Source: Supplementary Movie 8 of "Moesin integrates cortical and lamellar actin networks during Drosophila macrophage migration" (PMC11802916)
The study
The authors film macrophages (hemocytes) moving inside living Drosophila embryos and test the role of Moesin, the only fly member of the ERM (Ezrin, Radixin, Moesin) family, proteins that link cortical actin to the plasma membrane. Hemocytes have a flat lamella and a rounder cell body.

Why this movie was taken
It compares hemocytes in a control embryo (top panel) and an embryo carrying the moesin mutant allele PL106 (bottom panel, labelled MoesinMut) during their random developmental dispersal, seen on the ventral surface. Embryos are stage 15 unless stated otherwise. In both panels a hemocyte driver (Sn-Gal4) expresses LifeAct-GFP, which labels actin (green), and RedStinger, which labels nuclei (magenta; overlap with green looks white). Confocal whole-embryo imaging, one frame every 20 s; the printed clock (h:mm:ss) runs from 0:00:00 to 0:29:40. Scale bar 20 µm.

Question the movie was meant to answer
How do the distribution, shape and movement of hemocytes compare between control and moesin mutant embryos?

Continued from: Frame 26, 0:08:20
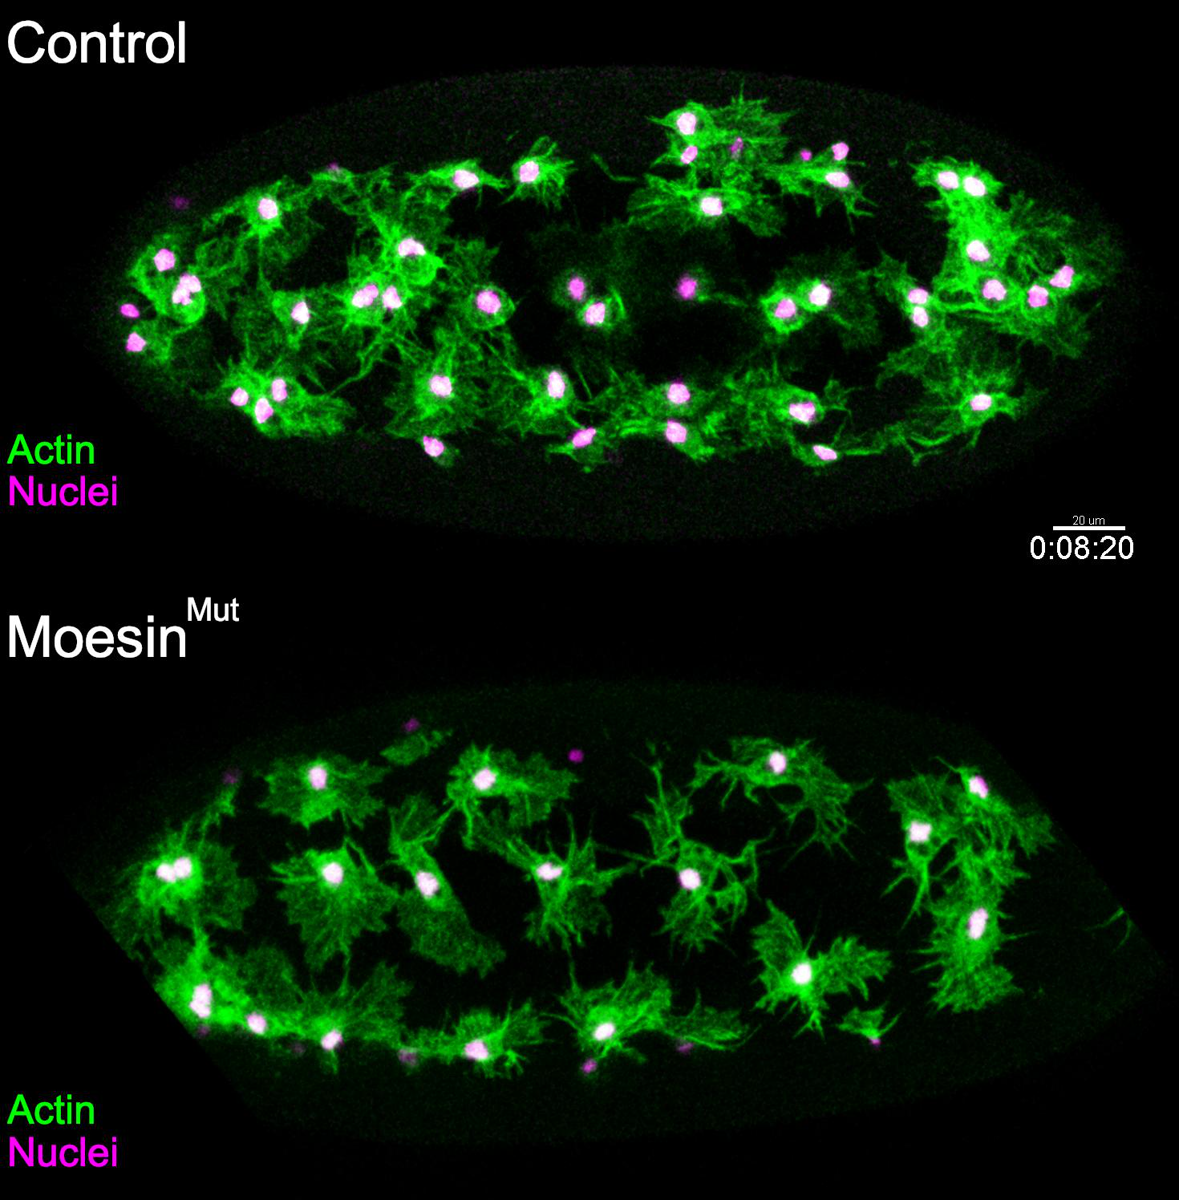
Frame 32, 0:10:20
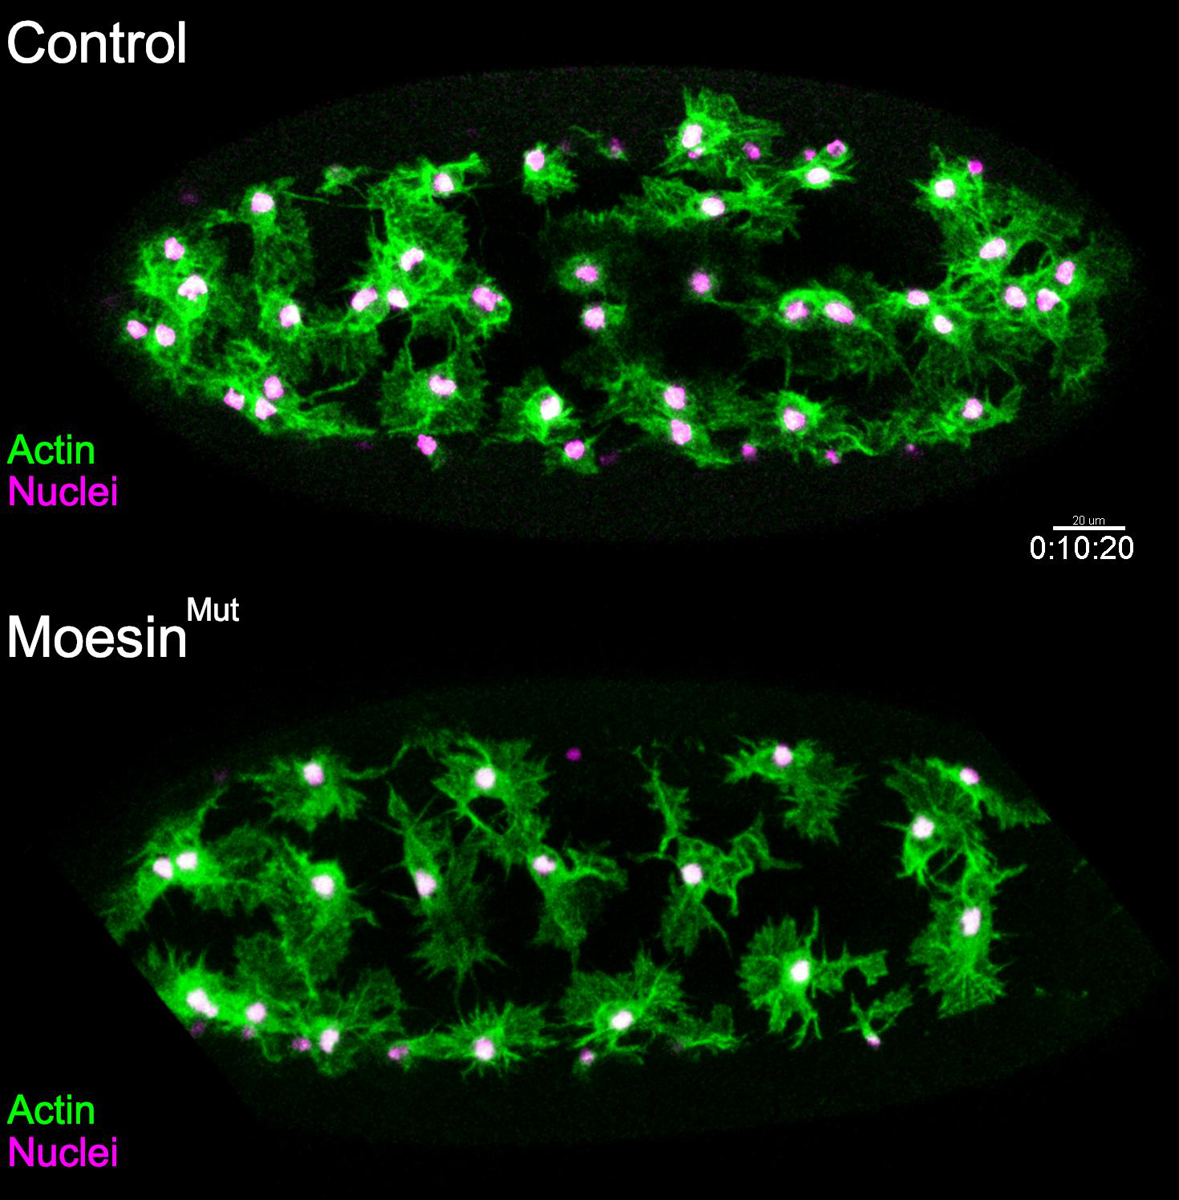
The control midline is starting to rearrange along its own length while flank cells keep letting go of neighbours. Near the far end, one nucleus of a midline pair shifts about 6 µm along the axis, and the pair's lamella joins the next two cells into a chain. The nuclei of those next two part from about 6 to 10 µm yet the cells stay linked, so contact does not always end in release. Elsewhere, a flank cell and a midline cell lose their last shared strands within about a minute. The flank nucleus moves 6 µm outward under condensed actin, starting before the last strand goes and continuing after it, so crawling may add to any recoil; the midline cell draws in around its nucleus. Small nuclei appear along that flank, probably arriving around the curve.

Mutant hemocytes mostly reshape in place: a lobed cell becomes a spiky, rounded fan with its nucleus nearly still, and the many-armed cell shifts less than 2 µm. One flank nucleus travels about 6 µm, and the two nuclei that nearly touched part slightly, so clustering without normal Moesin can be brief.

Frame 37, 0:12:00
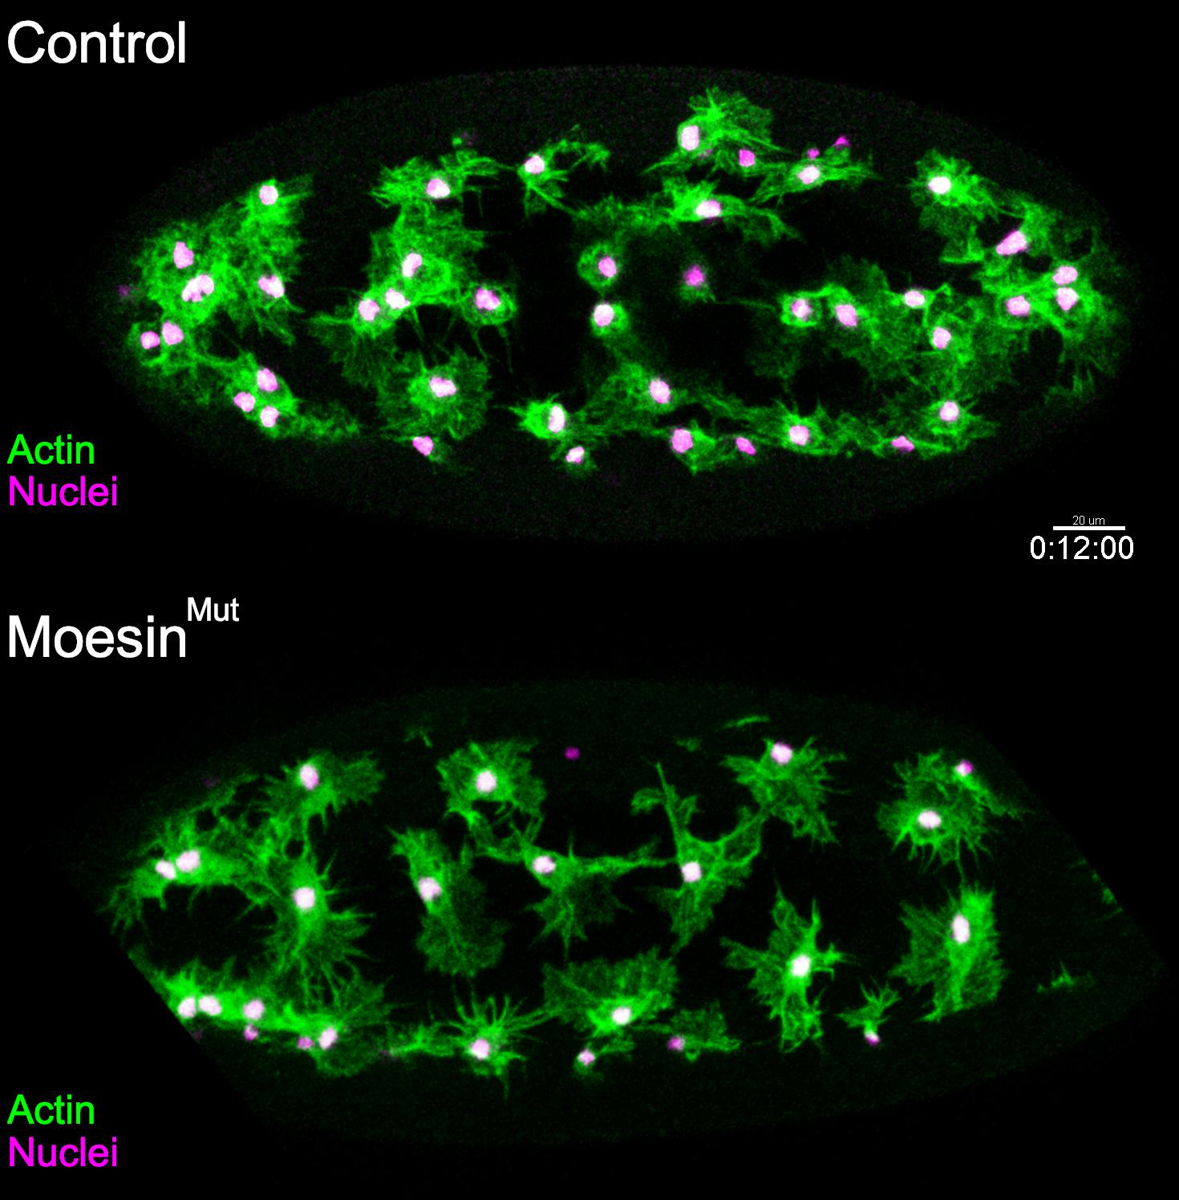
Control hemocytes are breaking contacts again, and this time the cell body follows. A cell on the head-end side of a midline trio loses their shared lamella, leaving only fine spikes across the gap, while its nucleus travels about 9 µm toward the head end and the nearer flank. The trio stays put. Its motion is spread over the whole interval, so it looks more like repolarised crawling than a single recoil. A stacked flank pair also parts by about 5 µm.

In the mutant, the many-armed cell becomes tethered: a straight actin bridge about 40 µm long links it to a central neighbour, and another arm reaches a flank cell. Neither central nucleus moves appreciably, so opposing anchors may be holding it in place, although tension is unmeasured. Two cells at one end disengage into separate lamellae with only about 3 µm of nuclear shift. Elsewhere, one nucleus travels about 6 µm, and two overlapping nuclei separate, probably neighbours sliding apart rather than a division. Contact release without normal Moesin is intact, but travel afterward is variable.

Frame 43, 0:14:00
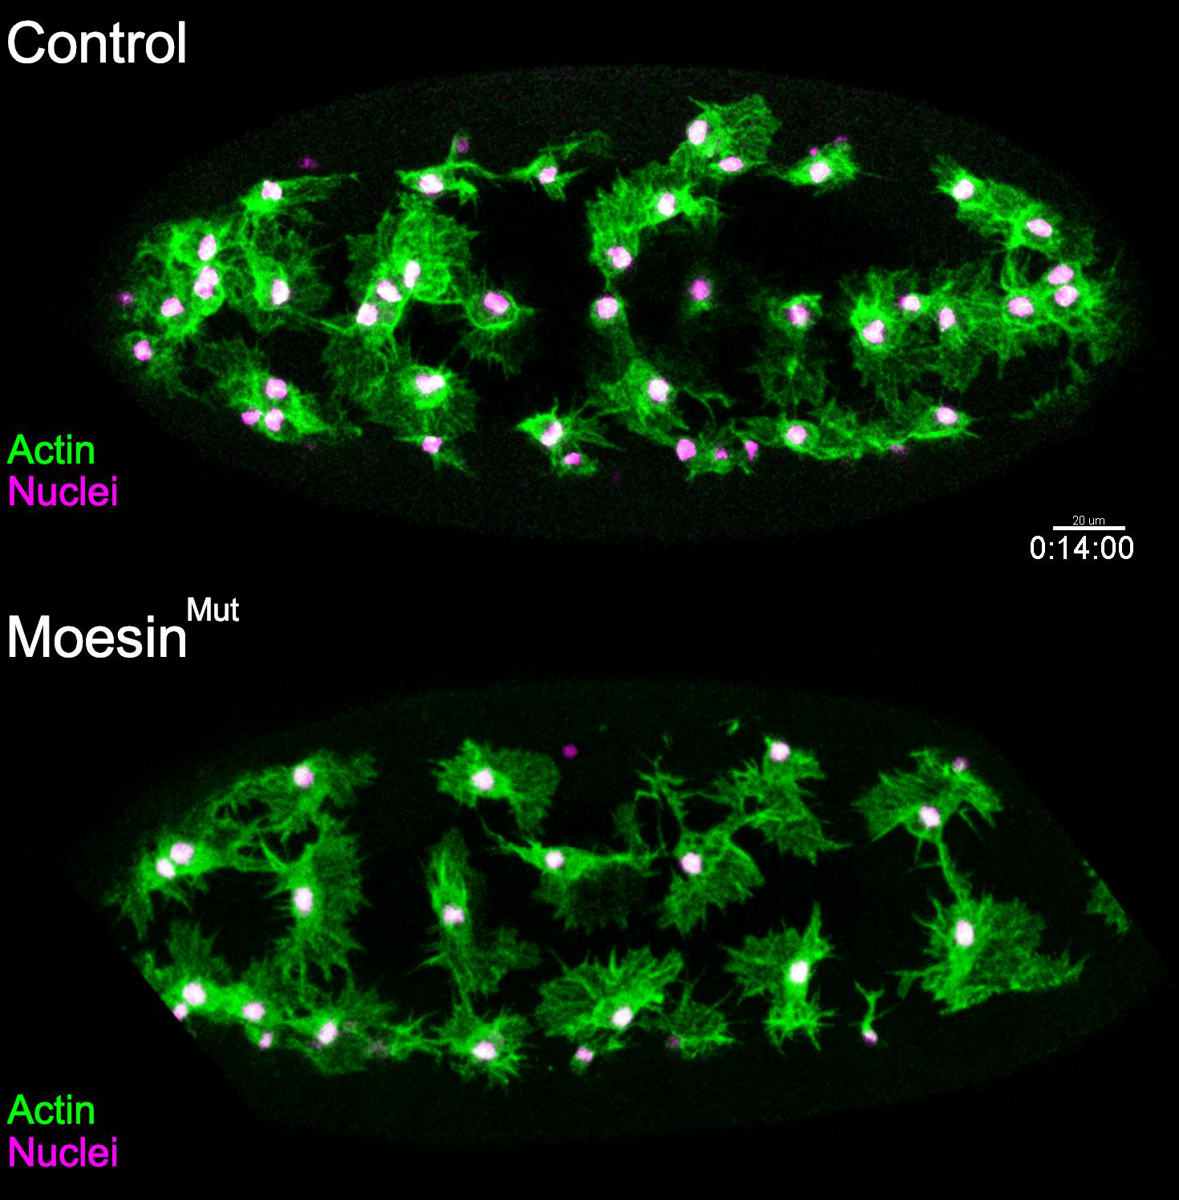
Control hemocytes are rebuilding some contacts as they lose others. In the midline chain toward the far end, one nucleus moves steadily about 9 µm from its neighbour, which barely shifts. Their shared lamella parts about a minute in, and actin then condenses around the leaving cell's nucleus. Because separation began before the break, pulling or repolarised crawling fits better than recoil alone. Its partner spreads a thin lamella toward a flank, into free space. Meanwhile a flank cell crawls about 12 µm along the axis and overlaps a midline hemocyte whose compact, ringed actin opens into a lamella. Two midline cells now link the flanks in an arc, so contact is also gained.

In the mutant, one central hemocyte narrows as its nucleus travels about 10 µm toward a flank cell that its lamella now reaches. Two far-end cells form a thin actin bridge late on, while one rebuilds its fan away from it with its nucleus nearly still. The many-armed cell stays tethered but regains a broader lamella, so tethering without normal Moesin does not prevent spreading.

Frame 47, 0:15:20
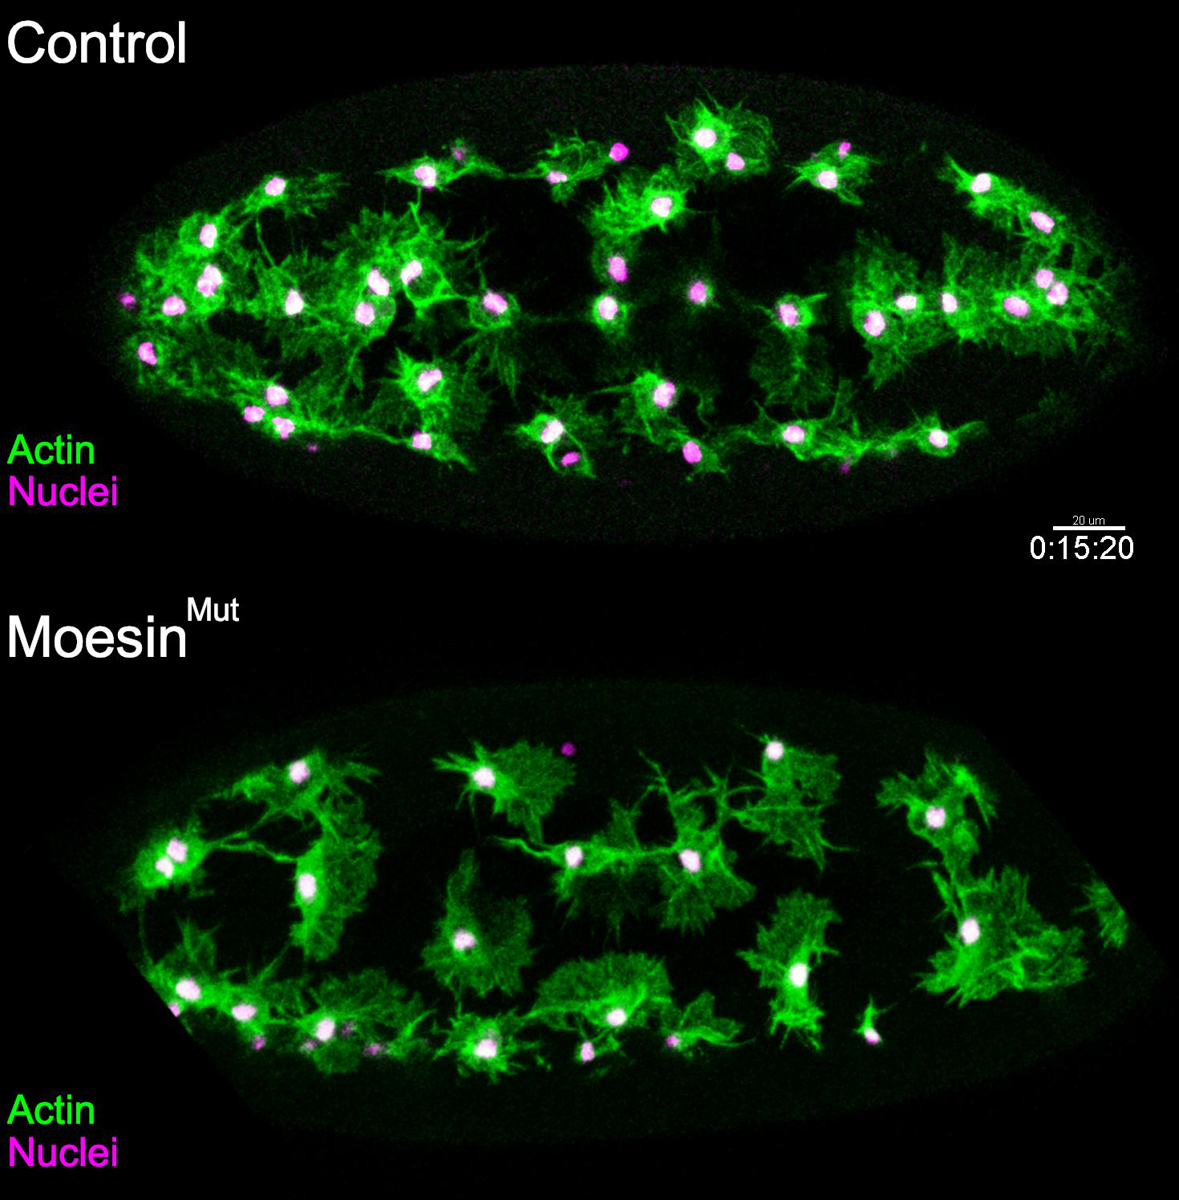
Actin tethers and cell-body movement are again changing separately. In the control, the midline arc breaks within about a minute: the central cell and its flank neighbour lose their strand and the central cell rounds into an actin-rimmed body, yet neither nucleus shifts more than about 2 µm. Letting go therefore need not produce recoil. The actin-rimmed compartment beside one trio nucleus becomes angular as straight bundles run from it to the next midline cell, but it stays closed. It may be a vacuole, which in embryonic macrophages typically holds engulfed apoptotic cells (PMC7428013), but cargo is unlabelled. Flank cells form a long actin strand, and a nucleus appears at the opposite flank, probably entering focus.

In the mutant, the many-armed cell stays put while its tethered neighbour's nucleus closes in by about 5–6 µm, trailing a thin arm behind. Tether contraction or active crawling could explain this. The hemocyte that had narrowed moves its nucleus another 8 µm, loses its thick link to the flank cell and spreads into a broad fan. The far-end bridge thins, then both cells spread lamella into the gap and stay in contact with little nuclear movement. Thus, without normal Moesin, cells can still travel, release and respread.

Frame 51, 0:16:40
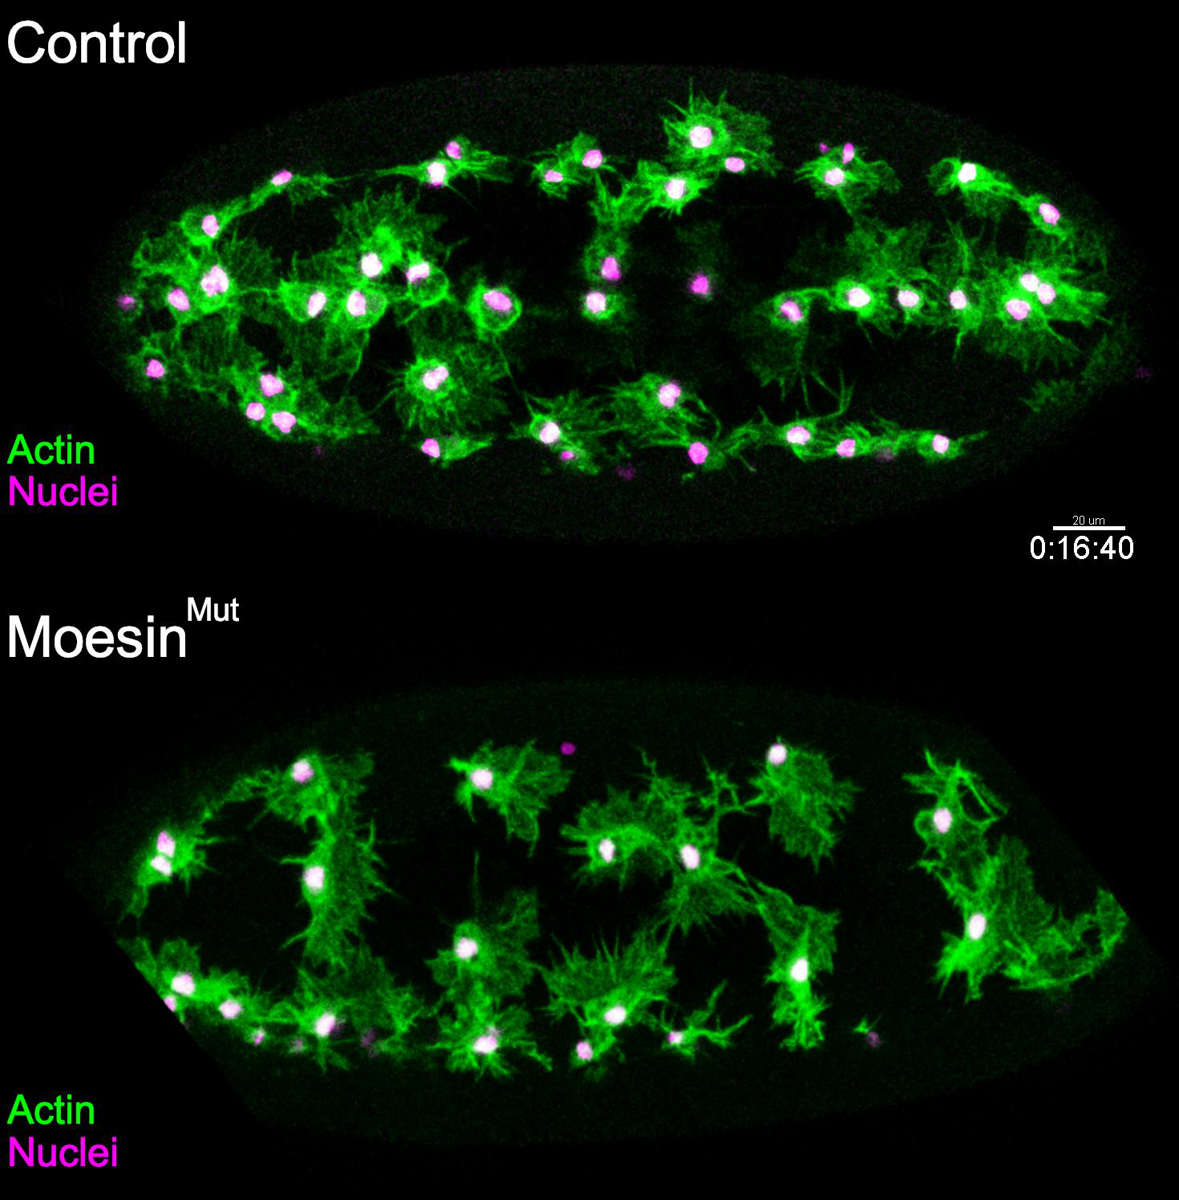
Tethers are now followed by approach in one cell and simple release in another, in both genotypes. In the control's far-end chain, one hemocyte moves its nucleus about 8 µm toward a midline neighbour, mostly in the last 40 s, as a straight actin bundle comes to span their narrowing gap. Pulling or directed crawling could explain this. Closer to the head end, a midline cell withdraws its fringed lamella and gathers actin into a ring around its body, yet its nucleus hardly moves. The compartment beside the trio nucleus regains a smooth, closed actin rim; a vacuole remains possible.

In the mutant, the tethered neighbour's nucleus travels another 9 µm toward the many-armed cell, loses its trailing arm and spreads a fan. The many-armed cell stays put but connects to another hemocyte on its other side. Toward the probable head end, a long arm between two cells disappears with only about 3 µm of nuclear shift. Normal Moesin is thus dispensable for either outcome.

